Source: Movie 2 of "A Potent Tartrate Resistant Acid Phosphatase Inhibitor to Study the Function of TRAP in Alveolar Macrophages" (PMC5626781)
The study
The authors study the enzyme TRAP (tartrate resistant acid phosphatase) in macrophages, and use RANKL to induce it and a gold compound, AubipyOMe, as an inhibitor, to test whether TRAP plays a part in cell migration over osteopontin.

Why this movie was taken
It is one of four live-imaging movies of RAW264.7 mouse macrophages on osteopontin-coated chamber slides, with or without RANKL pretreatment (200 ng/ml, 48 h) and with or without AubipyOMe (80 nM). This one is without inhibitor; the text does not make fully clear whether it is the untreated control (the more literal reading) or the RANKL-pretreated cells. Cells were labelled with CFSE (green) and filmed overnight by confocal microscopy with 1% zymosan to stimulate movement, one picture every 10 min. Single panel, processed in Imaris; green balls appear to be tracking spots. Lines are tracks coloured by time (blue early, red late), already drawn in the first frame. The printed clock runs from 0:00:00 to 11:25:00 in the last usable frame. Scale bar 100 µm.

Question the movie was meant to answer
How much, how far and in what manner do the macrophages move over osteopontin in this condition?

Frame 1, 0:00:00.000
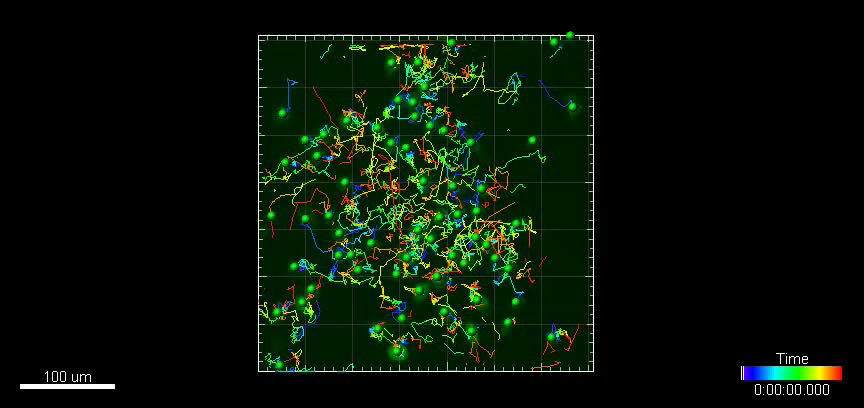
These are RAW264.7 mouse macrophages crawling on osteopontin, a phosphorylated matrix protein that macrophages are known to grip through integrins such as αvβ3. A macrophage moves by pushing out an actin-driven front, anchoring it through integrins and releasing its rear, so its speed depends on adhesion that is firm but reversible. In osteoclasts, secreted TRAP removes phosphates from osteopontin and so promotes detachment and migration [PMC5602878]; TRAP made by these macrophages could likewise loosen their own footing. RANKL raises TRAP and AubipyOMe inhibits it. This movie has no inhibitor, but whether the cells received RANKL is uncertain. Zymosan, a yeast-wall particle sensed by Dectin-1 and TLR2, supplies the stimulus to move.

At time zero, about 65 CFSE-labelled macrophages, marked by tracking spots, lie mostly as separate individuals, denser in the middle of the field than at its edges. No movement has been seen yet, but the pre-drawn tracks preview the night: most paths are folded and stay within tens of micrometres, while a few cells travel farther. The headings share no obvious direction, which suggests random searching rather than chemotaxis. Short fragments and very straight segments may reflect broken or mistaken links between cells, a real risk in the crowded centre when positions are sampled only every few minutes.

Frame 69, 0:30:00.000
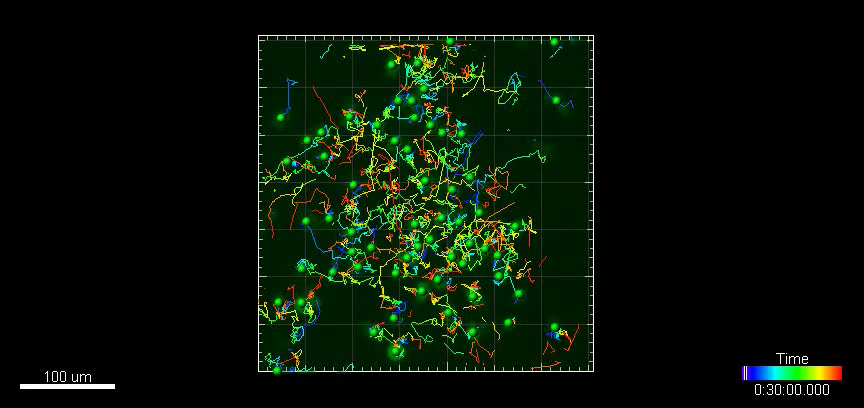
The macrophages are already crawling individually within the first half hour, and very unevenly. One cell near the edge, away from the crowd, moves about 18 µm inward, roughly 0.6 µm/min, with about half of that distance covered in the last ten minutes. Several others shift by around 10 µm, while most stay within a few micrometres. Neighbours head different ways, which supports random searching. Shared drift is a weaker test, because a dark strip opening along the field's upper border shows that the images were re-aligned by a few micrometres, which would hide a slow common heading.

This stop-and-go behaviour fits cells whose fronts push forward while their integrin grip on osteopontin holds or releases at different moments. Local differences in TRAP-dependent loosening could contribute, but neither TRAP nor adhesions are visible here. So early a start cannot separate spontaneous motility from a response to zymosan.

A few edge spots vanish. One, on the right side, leaves faint blurred CFSE signal nearby, so that macrophage has probably drifted out of focus rather than died; the others may have left the field or lost their tracks. The clock advances in five-minute steps although the stated sampling is ten; if ten is right, the speeds given here should be halved.

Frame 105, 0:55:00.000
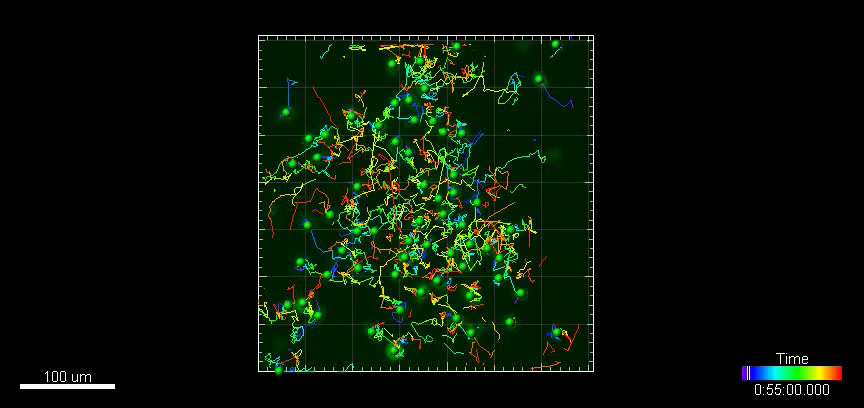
The macrophages keep moving singly, in bursts and rests. The mobile edge cell described earlier speeds up, covering about 22 µm in ten minutes (roughly 2 µm/min), slows over the next five, then stays almost still for the final ten. A cell in the crowded lower centre does the reverse, holding its place for about fifteen minutes before stepping some 7 µm sideways. Many others shift by less than 10 µm and show no shared heading.

Such runs and rests fit a macrophage whose leading edge persists while its rear releases, then loses polarity or becomes held by integrin adhesions. TRAP acting on osteopontin could tip that balance, but this is a guess, and so is any zymosan contact causing the stops.

One spot near the edge appears, stays put for about fifteen minutes and vanishes, while another appears beside two neighbours and then moves roughly 12 µm. With no visible division or death, these are probably cells gained or lost by detection.

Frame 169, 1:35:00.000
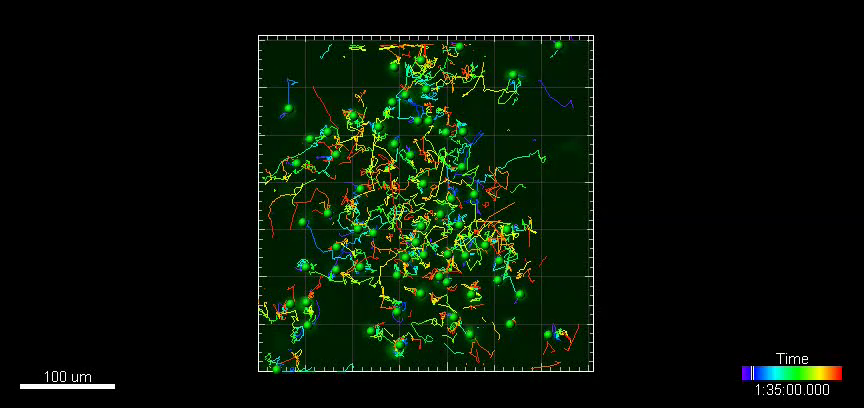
The macrophages still crawl singly and locally; in these 40 minutes most travel less than 10 µm and the larger net moves are only about 10-20 µm. The longest is not a burst: a cell on the crowd's upper left creeps about 20 µm inward at roughly 0.5 µm/min, as expected when front advance and rear release stay matched. Bursts elsewhere remain unsynchronised: a lower-left cell makes most of its 15 µm move within ten minutes, whereas one in the crowded centre holds for at least ten minutes before stepping about 12 µm in another direction. This favours cell-by-cell shifts in polarity and integrin grip over a common response to a zymosan gradient, although gradients and adhesions are not visible.

The mobile edge cell rests, then at 1:05 a second spot appears about 14 µm inward beside its own. The original is gone by 1:15, and the new spot later advances another 12 µm. Probably one stretched cell was briefly detected twice as its front advanced and its rear followed; a second cell or a division is not excluded. Its first track ends here, supporting the earlier concern that broken tracks understate how far individual cells travel.

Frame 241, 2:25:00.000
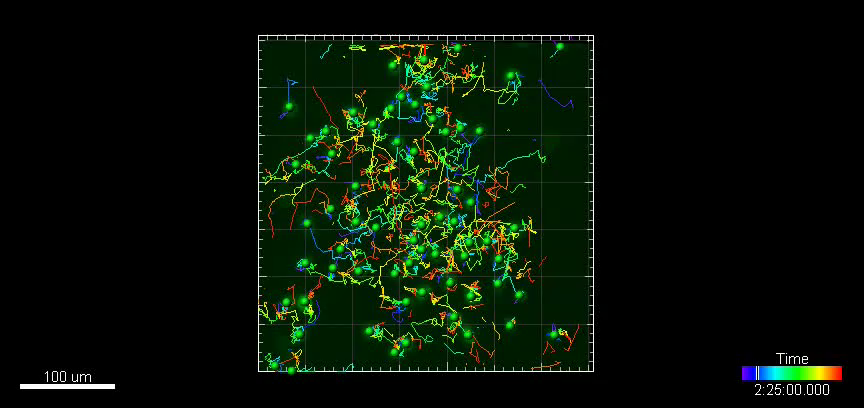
The macrophages still switch individually between runs and rests. The typical pace has eased, to a median near 0.15 µm/min from about 0.19 in the first hour, yet this interval shows the largest displacement so far. One cell at the upper side of the crowd travels about 40 µm outward: over 30 µm in the first fifteen minutes (at least 2 µm/min), roughly 6 µm in the next ten, then almost nothing for the last twenty-five. Its intermediate positions form one continuous path, so a mistaken link is unlikely. The earlier mobile edge cell now only wanders within several micrometres, suggesting that fast crawling is a temporary polarised state rather than a fixed property of certain cells.

Another gait appears below the crowd, where a cell creeps about 14 µm at a fairly steady rate over the whole interval, probably with front protrusion and rear release better matched. Most others stay local, without a shared heading.

An isolated cell on the left briefly carries two spots about 8 µm apart, then one again. This strengthens the case for double detection of one cell over division.

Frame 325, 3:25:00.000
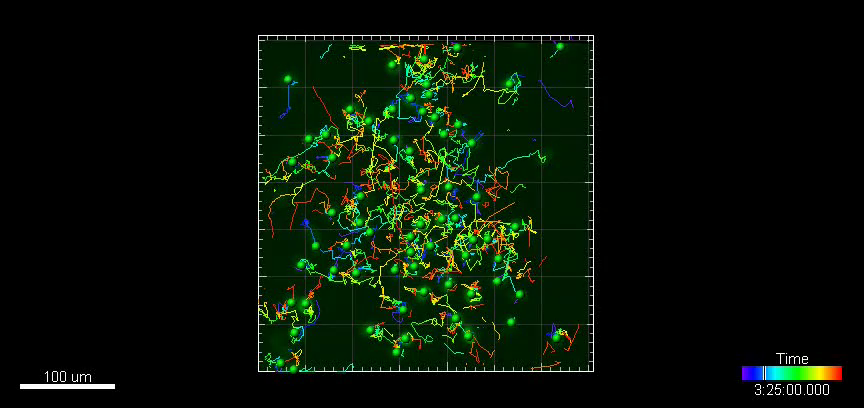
The macrophage population has slowed: the typical pace is now about 0.13 µm/min, roughly two-thirds of its first-hour value, and the sparser cells, which are hardest to confuse, show the same fall. The first burst of crawling may have reflected handling or fresh zymosan, with integrin grip strengthening since, but these are guesses.

Long rests still end in occasional brief runs. The isolated upper-left macrophage stays near one place for at least 40 minutes, shifts about 27 µm between 3:05 and 3:15 (averaging nearly 3 µm/min), then stops. A cell on the left flank creeps only about 7 µm in 50 minutes, then its spot lies 18 µm farther inward by 3:25. A second spot about 10 µm ahead of it at 3:00 and 3:10 suggests that this cell had already stretched forward, so detection moving from rear to front probably exaggerates the sprint. A third, at the upper right of the crowd, holds until 3:10, steps about 15 µm and rests again. The three head in different directions, while most other cells stay within about 10 µm.

Such pauses suggest that establishing a front or releasing the rear limits travel more than crawling speed does. TRAP could influence that release, but it is not visible.

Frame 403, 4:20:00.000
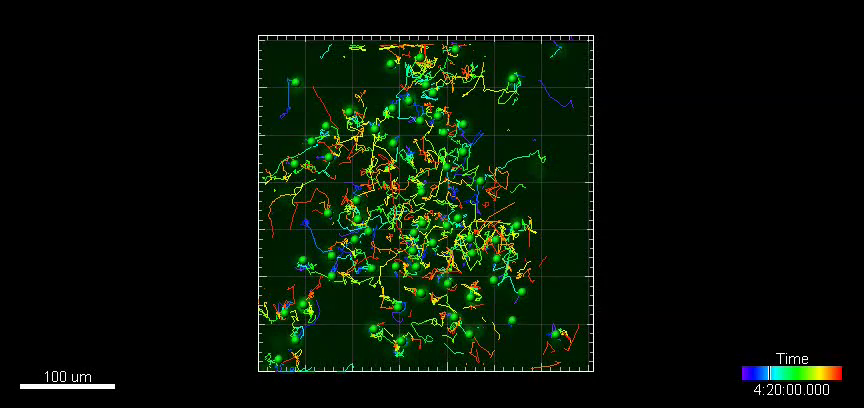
The macrophages stay in a slow phase, with a typical pace still about 0.13-0.14 µm/min and little sign of recovery, so the slowing now spans about two hours and involves the population rather than a few cells. Longer integrin hold, zymosan uptake or fading of an early stimulus could each explain it; none is visible.

The two cells that had just run have changed pace. The isolated upper-left cell shifts only about 8 µm in 55 minutes, much of it early. The left-flank cell creeps inward about 20 µm, averaging under 0.4 µm/min, after the jump that double detection may have exaggerated. Passing between rest, run and creep suggests interchangeable adhesion and polarity states rather than separate cell types.

Runs still start independently. A cell on the crowd's right side moves about 17 µm toward the top by 3:50, then nearly stops; one at the lower left holds for over half an hour, then steps mostly sideways, about 13 µm, around 4:05. Front formation or rear release probably gates these starts, with any TRAP contribution still unseen.

A spot inside the crowd disappears, leaving cell death and lost detection indistinguishable.

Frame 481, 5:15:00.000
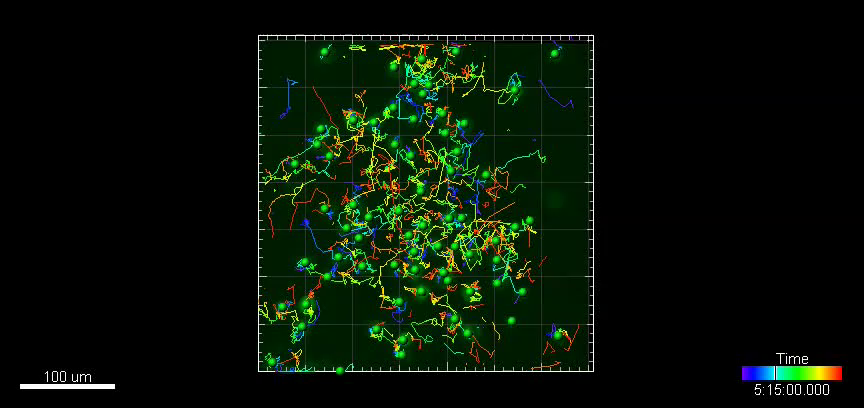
Most macrophages stay in the resting or slow-creeping state for another interval, with clear net shifts of at most about 15 µm and a typical pace near 0.14-0.17 µm/min. The slow phase therefore persists but is no longer deepening, and the pace edges up after 5:00. Cells along the left flank and below the crowd move less than 10 µm in 55 minutes. The movers go gradually: a lower-left cell creeps about 15 µm inward, and one at the upper right drifts about 12 µm, mostly in the second half. This slow gait fits small front advances matched by rear release, with most cells probably still held by integrins.

The isolated upper-left cell loses its spot by 4:30, and by 4:45 one appears about 40 µm away, toward the upper edge. If it is the same cell, it ran at roughly 1.6 µm/min or more and its track broke at the fastest moment, so the tracks would miss just such runs. A new arrival is also possible. Other spots appear at the field's borders, probably cells entering, and a second spot beside a right-hand cell has uncertain origin.

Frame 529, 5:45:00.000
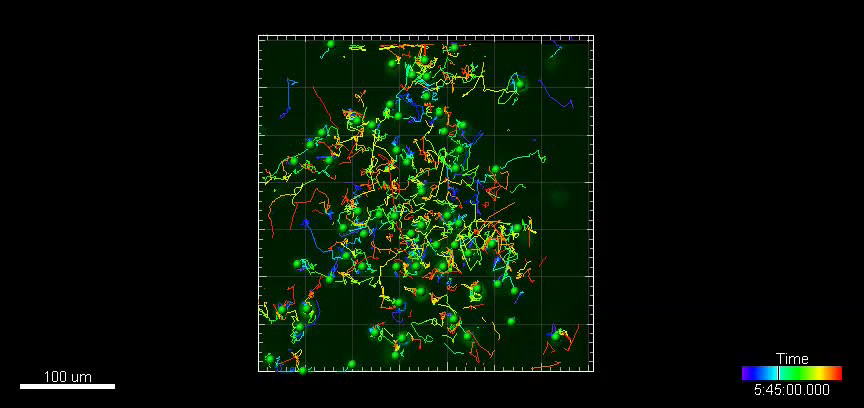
The macrophages are leaving their slow phase: the typical pace rises to about 0.19 µm/min, near its first-hour value, and short bursts return among mostly slow or resting cells. The slowing was therefore real but reversible, so the cells had not lost the ability to crawl. A cell at the upper side of the crowd stays put for ten minutes, moves sideways about 15 µm by 5:35, with nearly 10 µm of that in five minutes (about 2 µm/min), then stops. This matches several earlier runs, but this one ends soon. Front collapse or renewed integrin grip probably cut it short.

At the bottom edge a cell creeps inward about 15 µm, and one on the crowd's right flank shifts about 12 µm outward, mostly between 5:25 and 5:35. Most others stay within 10 µm, with no shared heading.

The second spot beside the right-hand cell is gone, consistent with double detection. An upper-right cell loses its spot, yet faint, blurred CFSE signal remains nearby. It probably left focus, perhaps by partly lifting off, rather than dying or leaving the field.

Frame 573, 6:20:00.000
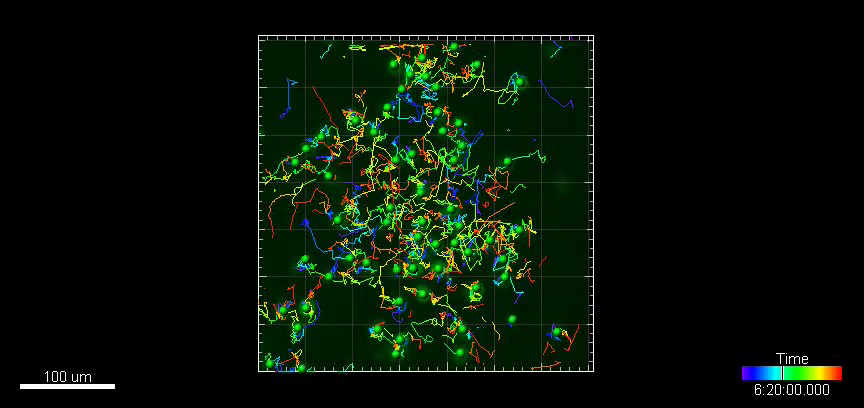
The macrophages still alternate rests and short bursts, but now one pair of neighbours moves almost together. Below the crowd, two cells stay local until 6:10, then step about 13 and 18 µm toward the bottom within five minutes. Contact between them or a shared local zymosan cue might have released both, but coincidence remains possible.

On the crowd's lower right flank, one cell steps about 16 µm toward the top by 5:50, around 3 µm/min, then holds. A neighbour seems to join it from about 13 µm to the side, but its spot is missing at 5:45 and three spots become two by 5:55, so a joint move there is not established; one cell may simply have lost detection.

A slower gait also continues: a cell at the upper right creeps about 15 µm outward over the whole interval (0.4 µm/min), consistent with front advance matched by rear release.

Spots at the upper and lower borders vanish, probably as cells leave the field, and another appears only briefly at the left border. Spots also disappear on the crowd's left side, where lost detection and cell loss cannot be distinguished.

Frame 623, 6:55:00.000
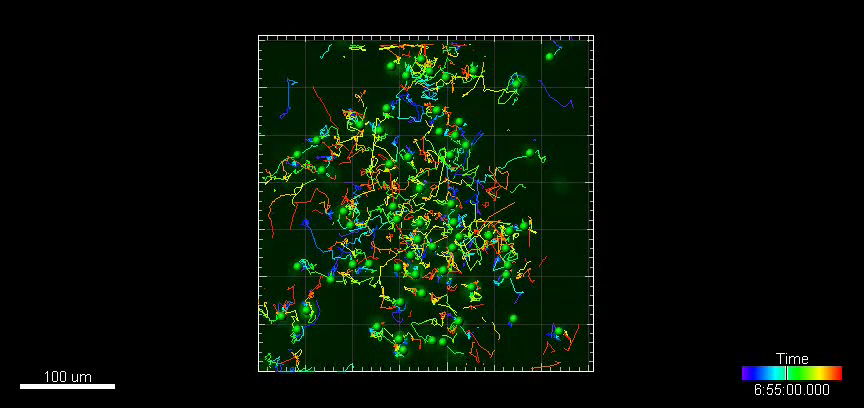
The macrophages mostly rest or creep, with many net shifts under 10 µm, while one shows a gait change without a turn. The upper-right cell that had been creeping outward accelerates on nearly the same heading, covering roughly 20 µm by 6:35 (about 1.5 µm/min), then slows and barely moves after 6:40. Its front probably stayed polarised while rear release quickened, so creeping may precede a run rather than being a separate state. Renewed integrin grip or loss of the front could explain the stop.

On the crowd's left side, a second spot appears beside a single cell by 6:25, persists and later steps separately, making two real cells likelier there than double detection. At the bottom, one spot is replaced between 6:50 and 6:55 by two, over 20 µm away; a fast run, new arrivals or detection error fit better than division, since no rounding is seen.

Near the upper-right border, the macrophage that had blurred regains its spot at 6:40, close to where it was lost. It had therefore most likely been out of focus and alive, rather than gone. Farther down the right side another blurred CFSE patch remains untracked.

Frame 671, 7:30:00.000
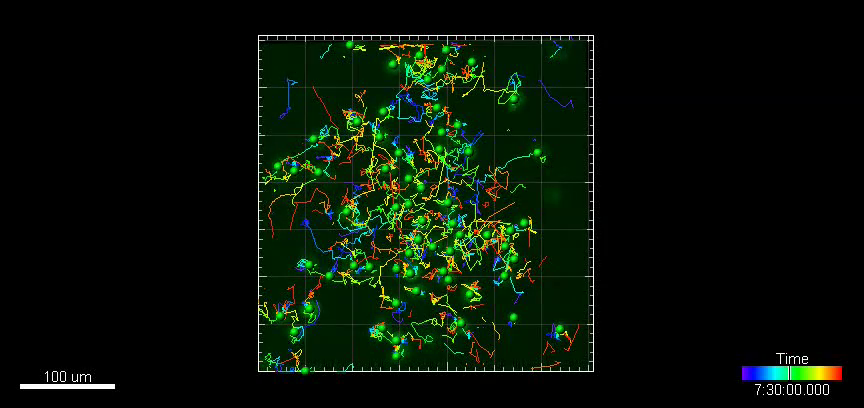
The macrophages keep crawling locally, but one left-flank cell now moves at an intermediate pace. It covers about 20 µm outward from 7:10 to 7:30, near 1 µm/min without a clear pause, which fits front advance and rear release staying coupled. An isolated cell below it instead steps about 12 µm inward by 7:05, then nearly stops. Many others shift less than 10 µm, still without a shared heading.

By 7:05 a second spot lies about 15 µm from that left-flank cell, and it stays behind as its neighbour leaves. Two cells are therefore likely; division is possible, but no rounding or splitting is visible, and late detection of an existing cell would look the same.

At the bottom, the two spots seen at 6:55 become one by 7:00, so double detection is now likelier there than two arrivals. The blurred CFSE signal on the right shifts roughly 10-15 µm inward, suggesting an out-of-focus cell that is still moving but untracked.

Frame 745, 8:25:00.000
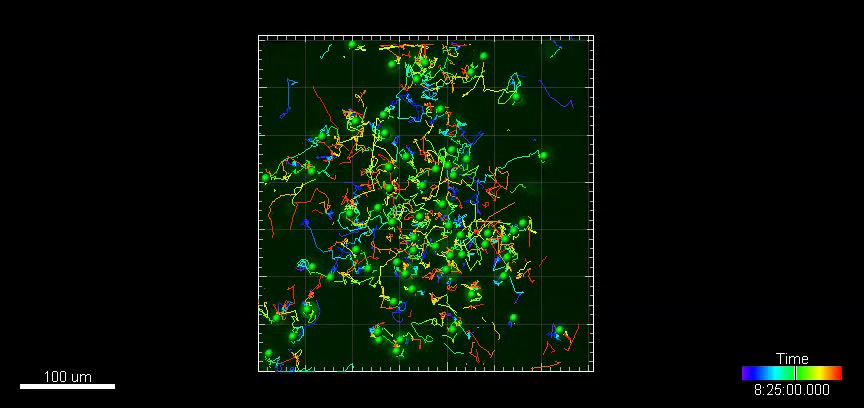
The macrophages still combine creeping with brief bursts, and one run now fades gradually rather than stopping abruptly. The left-flank cell that had moved outward near 1 µm/min keeps its heading but covers only about 17 µm in 55 minutes, slowing from roughly 0.4 to 0.2 µm/min. Its front probably stays polarised while rear release slows, the reverse of the earlier creep-to-run switch; TRAP could affect such release, but is not visible.

On the crowd's left side, another cell rests, steps about 16 µm toward the top between 7:50 and 7:55 (over 3 µm/min), then holds its new place for twenty minutes. Just below it, three close spots become two around 7:45, when one cell comes to lie roughly 15 µm nearer the top and then creeps; which of the three moved, and whether the missing one was a second detection, is unclear. Most others stay within 10 µm.

The left-flank neighbour stayed behind until the two were over 25 µm apart, supporting two cells over double detection. Its spot then disappears, leaving its fate unknown.

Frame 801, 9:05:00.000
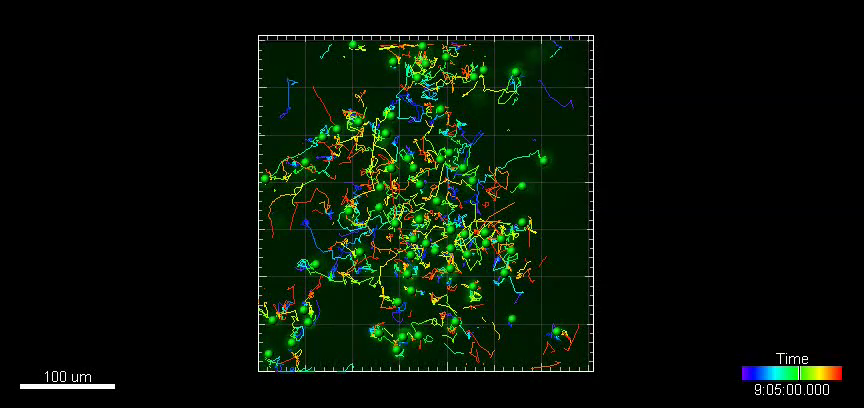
Most macrophages are resting or creeping locally, many shifting less than 10 µm. The left-flank cell whose run had been fading has stopped near the left border, holding within a few micrometres for 40 minutes. Renewed integrin grip or a lost front could explain this, but neither is visible.

The upper-right cell makes the largest apparent move, about 25 µm toward the top. At 8:30 it carries two spots about 15 µm apart; by 8:35 only the leading one remains, and it creeps some 10 µm more by 9:05. A stretched cell extending its front before its rear follows fits best, so the first jump probably overstates its speed, though two cells are not excluded.

On the right side a spot appears by 9:00, far from other tracked cells. The out-of-focus macrophage noted earlier has perhaps come back into focus, but a new arrival is possible. Spots gained near the upper edge and lost left of the crowd leave entry, departure and failed detection unresolved.

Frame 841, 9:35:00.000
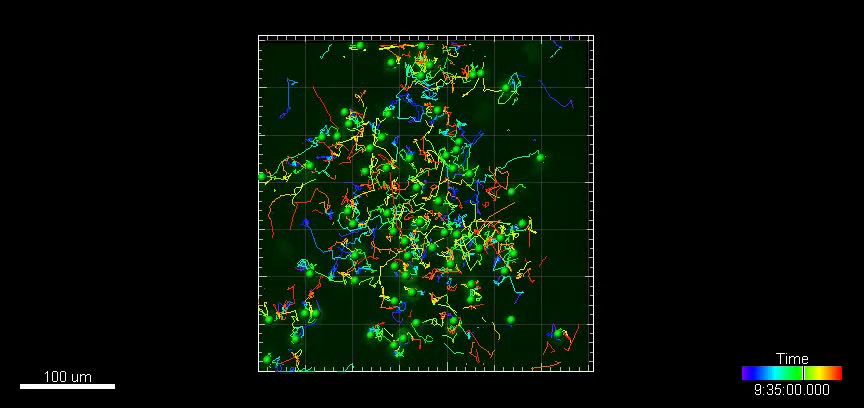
The macrophages are crawling faster than at any earlier time: the typical pace reaches about 0.22 µm/min, well above the 0.13-0.14 of the slow phase, although rests still separate the moves. A late response to zymosan is one candidate; in RAW264.7 cells, TLR2 and other TLR ligands induce Src, which is needed for the motility they evoke [PMC4980824]. Accumulating TRAP loosening the coat is another. Neither is visible.

One cell appears to have reversed. The cell near the upper edge on the right, probably the one that had just advanced toward the top, now moves about 20 µm back. It barely shifts in the first five minutes, creeps roughly 10 µm by 9:25, then covers nearly as much again in the last ten (about 1 µm/min). Its old front has probably collapsed and a new one formed elsewhere; reversals like this add path length but little net travel, helping to explain the folded tracks.

The right-side spot that appeared at 9:00 vanishes around 9:25 and returns by 9:35, about 12 µm inward of its 9:05 position. This is most simply one cell crawling through a detection gap, so a lost spot need not mean a lost cell. A new spot by 9:20 on the crowd's upper left persists; late detection, arrival and division remain unresolved.

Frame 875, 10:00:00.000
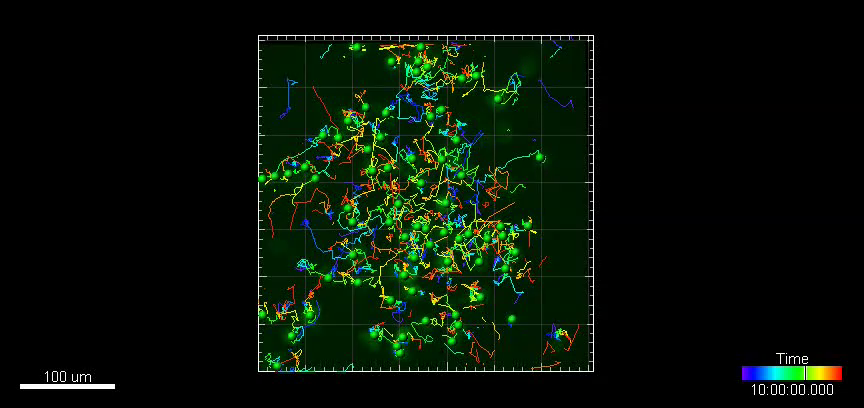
The macrophages still rest, creep and run independently, at the quicker pace seen since about nine hours. An isolated cell on the lower left flank holds until 9:40, moves about 13 µm inward by 9:50, most of it in the last five minutes (nearly 2 µm/min), then creeps about 8 µm more. This fits a sudden rear release followed by slower advance of the same front, though adhesions are not visible. The reversed cell near the upper edge keeps its new heading for roughly 14 µm but has slowed since 9:45, so its new front probably persists while its advance weakens. Many others, including the isolated lower-right cell, barely shift.

On the upper left flank, three extra spots appear together by 9:55, forming a row between the border cell and its neighbour, and are still there at 10:00. They appear too abruptly for divisions or ordinary crawling; cells settling into focus or detection errors fit better. Two adjacent lower-left spots become one by 9:40, again suggesting double detection. The intermittent right-side spot vanishes by 9:50, leaving that cell's fate unknown.

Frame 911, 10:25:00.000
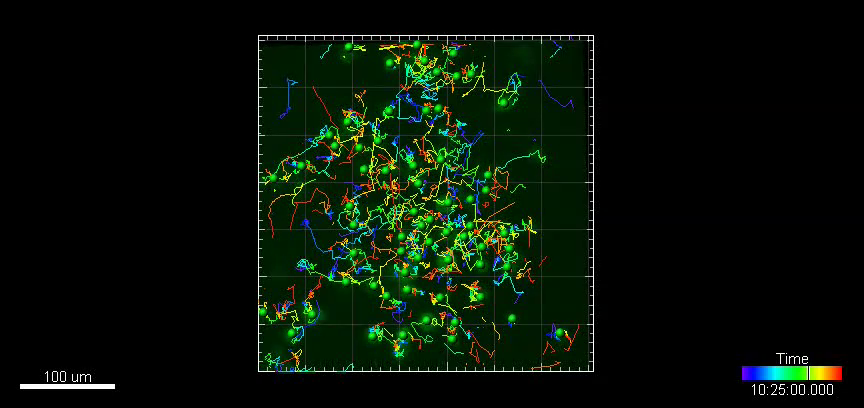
The macrophages now crawl at their quickest, with a typical pace near 0.25 µm/min, about twice that of the slow phase. They still move independently: two neighbours below the crowd's left side end about 18 µm farther inward, but by different gaits. One creeps the whole way at a fairly even 0.7 µm/min. The other jumps about 17 µm in the first five minutes (over 3 µm/min), then only shifts to and fro by several micrometres. A cell just above them barely moves, so drift is not the cause. Sudden rear release in one cell and matched front advance and release in the other would explain the difference; a common cue could have set their shared heading, but coincidence is as likely.

On the crowd's right flank another cell shifts about 17 µm outward by 10:10, nearly pauses, then starts back by 10:20, suggesting its front was lost and re-formed. The cell that reversed near the upper edge has slowed to about 8 µm.

At the crowd's upper left, one cell moves about 14 µm toward a neighbour by 10:05, and its spot is gone by 10:15. Contact may have made the two inseparable to detection, but engulfment or fusion cannot be inferred. The left-flank row of spots has shrunk, which weakens the idea that cells had settled there and favours unreliable detection.

